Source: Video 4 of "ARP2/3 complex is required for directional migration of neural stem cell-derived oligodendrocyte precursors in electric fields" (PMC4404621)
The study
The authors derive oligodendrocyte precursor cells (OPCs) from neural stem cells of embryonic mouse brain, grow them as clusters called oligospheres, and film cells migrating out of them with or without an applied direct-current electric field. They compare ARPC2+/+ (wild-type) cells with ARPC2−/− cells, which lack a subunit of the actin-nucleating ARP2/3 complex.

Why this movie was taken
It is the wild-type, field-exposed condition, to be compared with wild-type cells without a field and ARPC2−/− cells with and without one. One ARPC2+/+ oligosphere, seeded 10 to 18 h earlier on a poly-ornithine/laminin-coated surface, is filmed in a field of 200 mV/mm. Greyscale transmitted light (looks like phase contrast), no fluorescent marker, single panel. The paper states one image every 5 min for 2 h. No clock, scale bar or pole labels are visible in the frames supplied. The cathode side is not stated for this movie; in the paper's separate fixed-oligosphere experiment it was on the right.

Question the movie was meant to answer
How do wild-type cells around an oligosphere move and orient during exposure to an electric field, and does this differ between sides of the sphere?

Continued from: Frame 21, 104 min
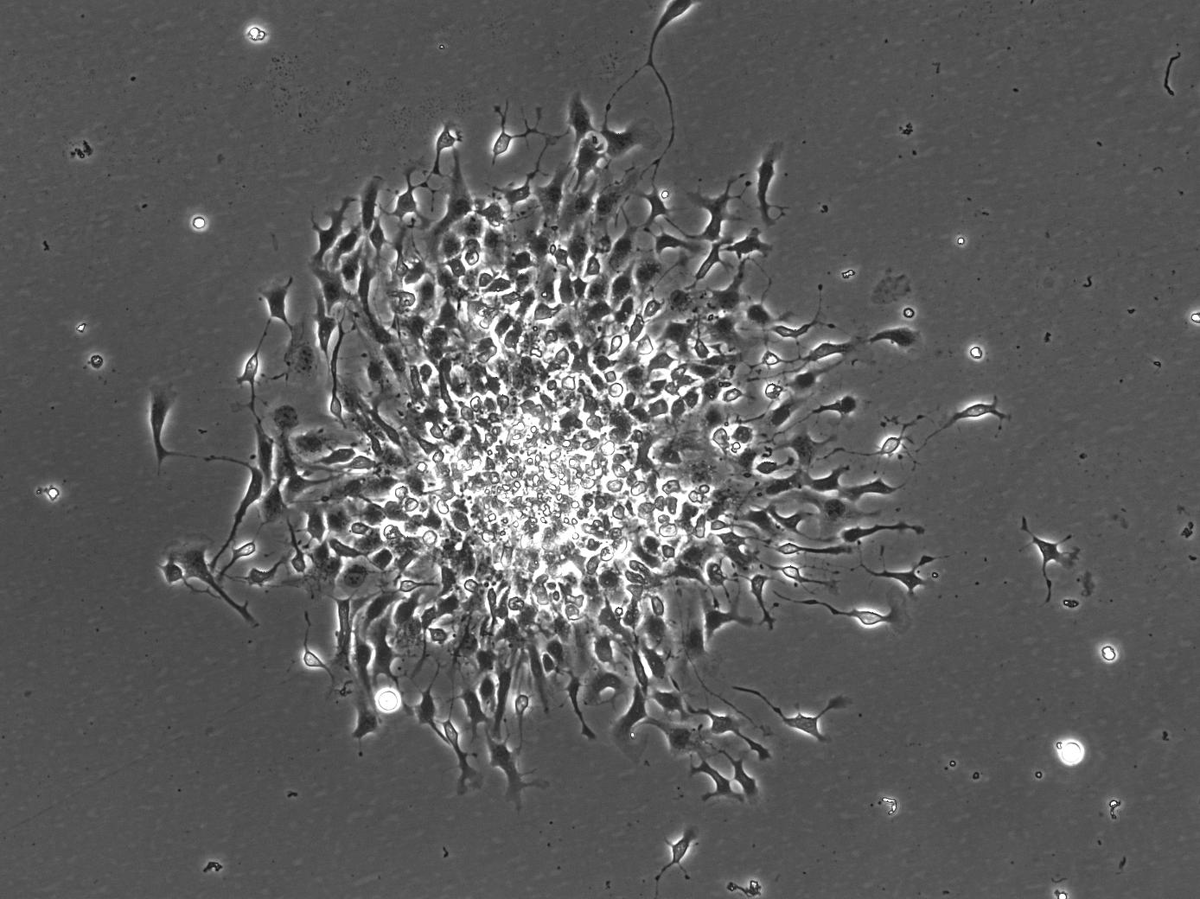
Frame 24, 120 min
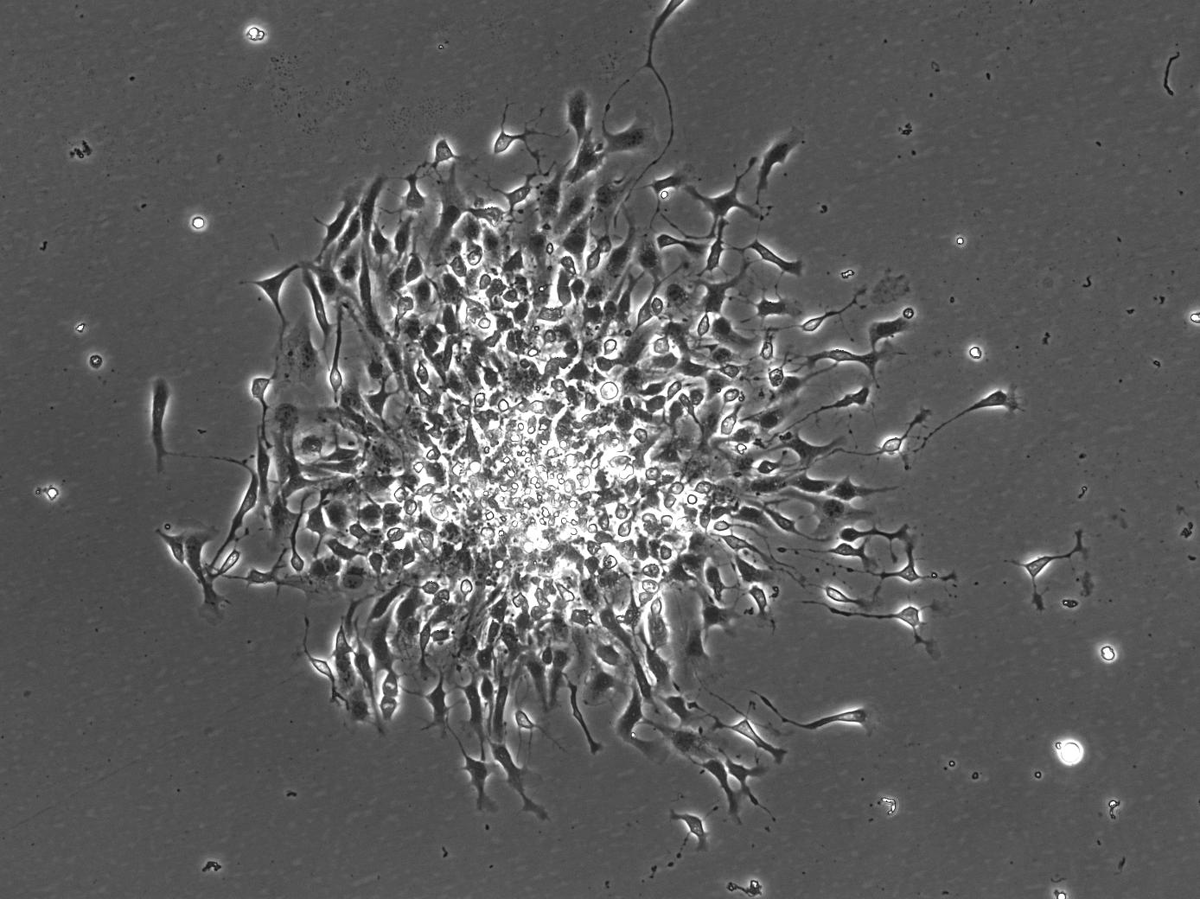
The precursors end the movie still biased along the shared axis, and the outward-moving flank shows the steering cycle clearly: extend, anchor, then pull. The outermost tethered cell lengthens its leading process by 115 min, then shortens it as its body moves forward by 120 min. The lower tethered cell resolves its fork into one process along the drift and advances, and a rim cell above it follows, drawing out its rear. The free migrant re-aims from across the drift to along it, though its body gains no ground, so polarity can recover before travel does. Probably the field decides which actin-rich protrusion persists.

The isolated cell reaches the sphere: its leading tip meets a rim cell's process by 115 min, and by 120 min it has lost that broad tip and spread new ends to either side, which looks like contact repulsion. Its movement now reports contact as well as any field.

The inward flank shows little coherent travel, its cells still lie along the rim, and one upper cell there extends outward. Many cells between the flanks still disperse radially. The sides therefore differ, but only the no-field and ARPC2−/− movies can show whether the field causes this or ARP2/3 is required.

The rounded inward-flank cell divides by 115 min, confirming mitosis, and its daughters begin flattening by 120 min.

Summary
An oligosphere disperses as its precursors grip laminin, extend a leading process, anchor it and pull the body after it. At 0 min cells radiated on all sides. By 16 min some had reshaped toward one shared direction, and by 31 min bodies followed: rim cells on one flank moved outward, while the detached cell and some neighbours on the opposite flank moved inward. The rest of that flank kept dispersing, including a fan-bearing pair that advanced outward until about 89 min. An isolated cell crawled in from outside by 52 min, extended along the shared axis from 57 min and moved that way, increasingly toward the sphere too, before touching a rim cell at 115 min. From about 68 min the inward flank changed mainly in orientation: its cells turned to lie along the rim, first near the detached cell and by 104 min along its whole length. Elsewhere, steering was mostly repeated re-aiming of processes, with many exceptions. Probably the field biases which actin-rich protrusions persist, while adhesion, tethers and crowding limit travel. Precursors also divided repeatedly throughout.

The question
The movie answers this partly. The bias lies in the outer rim. Over 2 h the rim of the outward-moving flank advanced more than twice as fast as the outward-moving part of the opposite flank, whose other part, near the detached cell, shifted slightly inward. The crowded inner halo dispersed outward on both flanks. In the companion wild-type movie without a field, the rim on the matching side hardly advanced and the opposite rim moved outward, so this lead of one side is not seen there. The sides also differ in orientation: radial on the outward-moving flank, along the rim on the other. The drift points to the side that held the cathode in the paper's fixed-sphere experiment, and cells from mouse neurospheres migrate to the cathode at 250 mV/mm (PMC5666257). This fits galvanotaxis, but the pole is unstated here and each condition is one sphere without full cell tracking. This movie cannot show that ARP2/3 is required.

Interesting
1. Inward-flank rim cells turn from mostly radial to lying along the rim, across the drift axis, between about 42 and 104 min. Outward dispersal and field steering may oppose each other there; many galvanotaxing cell types also align across the field (PMC12193095). I am sure of the pattern, not the cause: radial order also weakens on the matching flank of the no-field sphere, though less, and another part of its rim lies tangentially. Test: measure cell angles with the field off, on and reversed, including in isolated cells.

2. Rim and halo cells divide repeatedly (for example by 16, 21, 37, 42, 52, 68, 73, 78 and 115 min), and daughters often flatten within about 5 to 10 min. Division may reset polarity and free tethered neighbours, as at 21 to 31 min. The divisions are nearly certain, the consequences speculative. Test: track daughters' directions and block mitosis.

3. Cells keep long, thin tethers while travelling, such as the outlying pair and the outermost tethered cell. These may be retraction fibres or microtubule-containing processes that restrain migration. I am sure they persist, unsure of their nature. Test: label actin and tubulin, then cut tethers by laser.

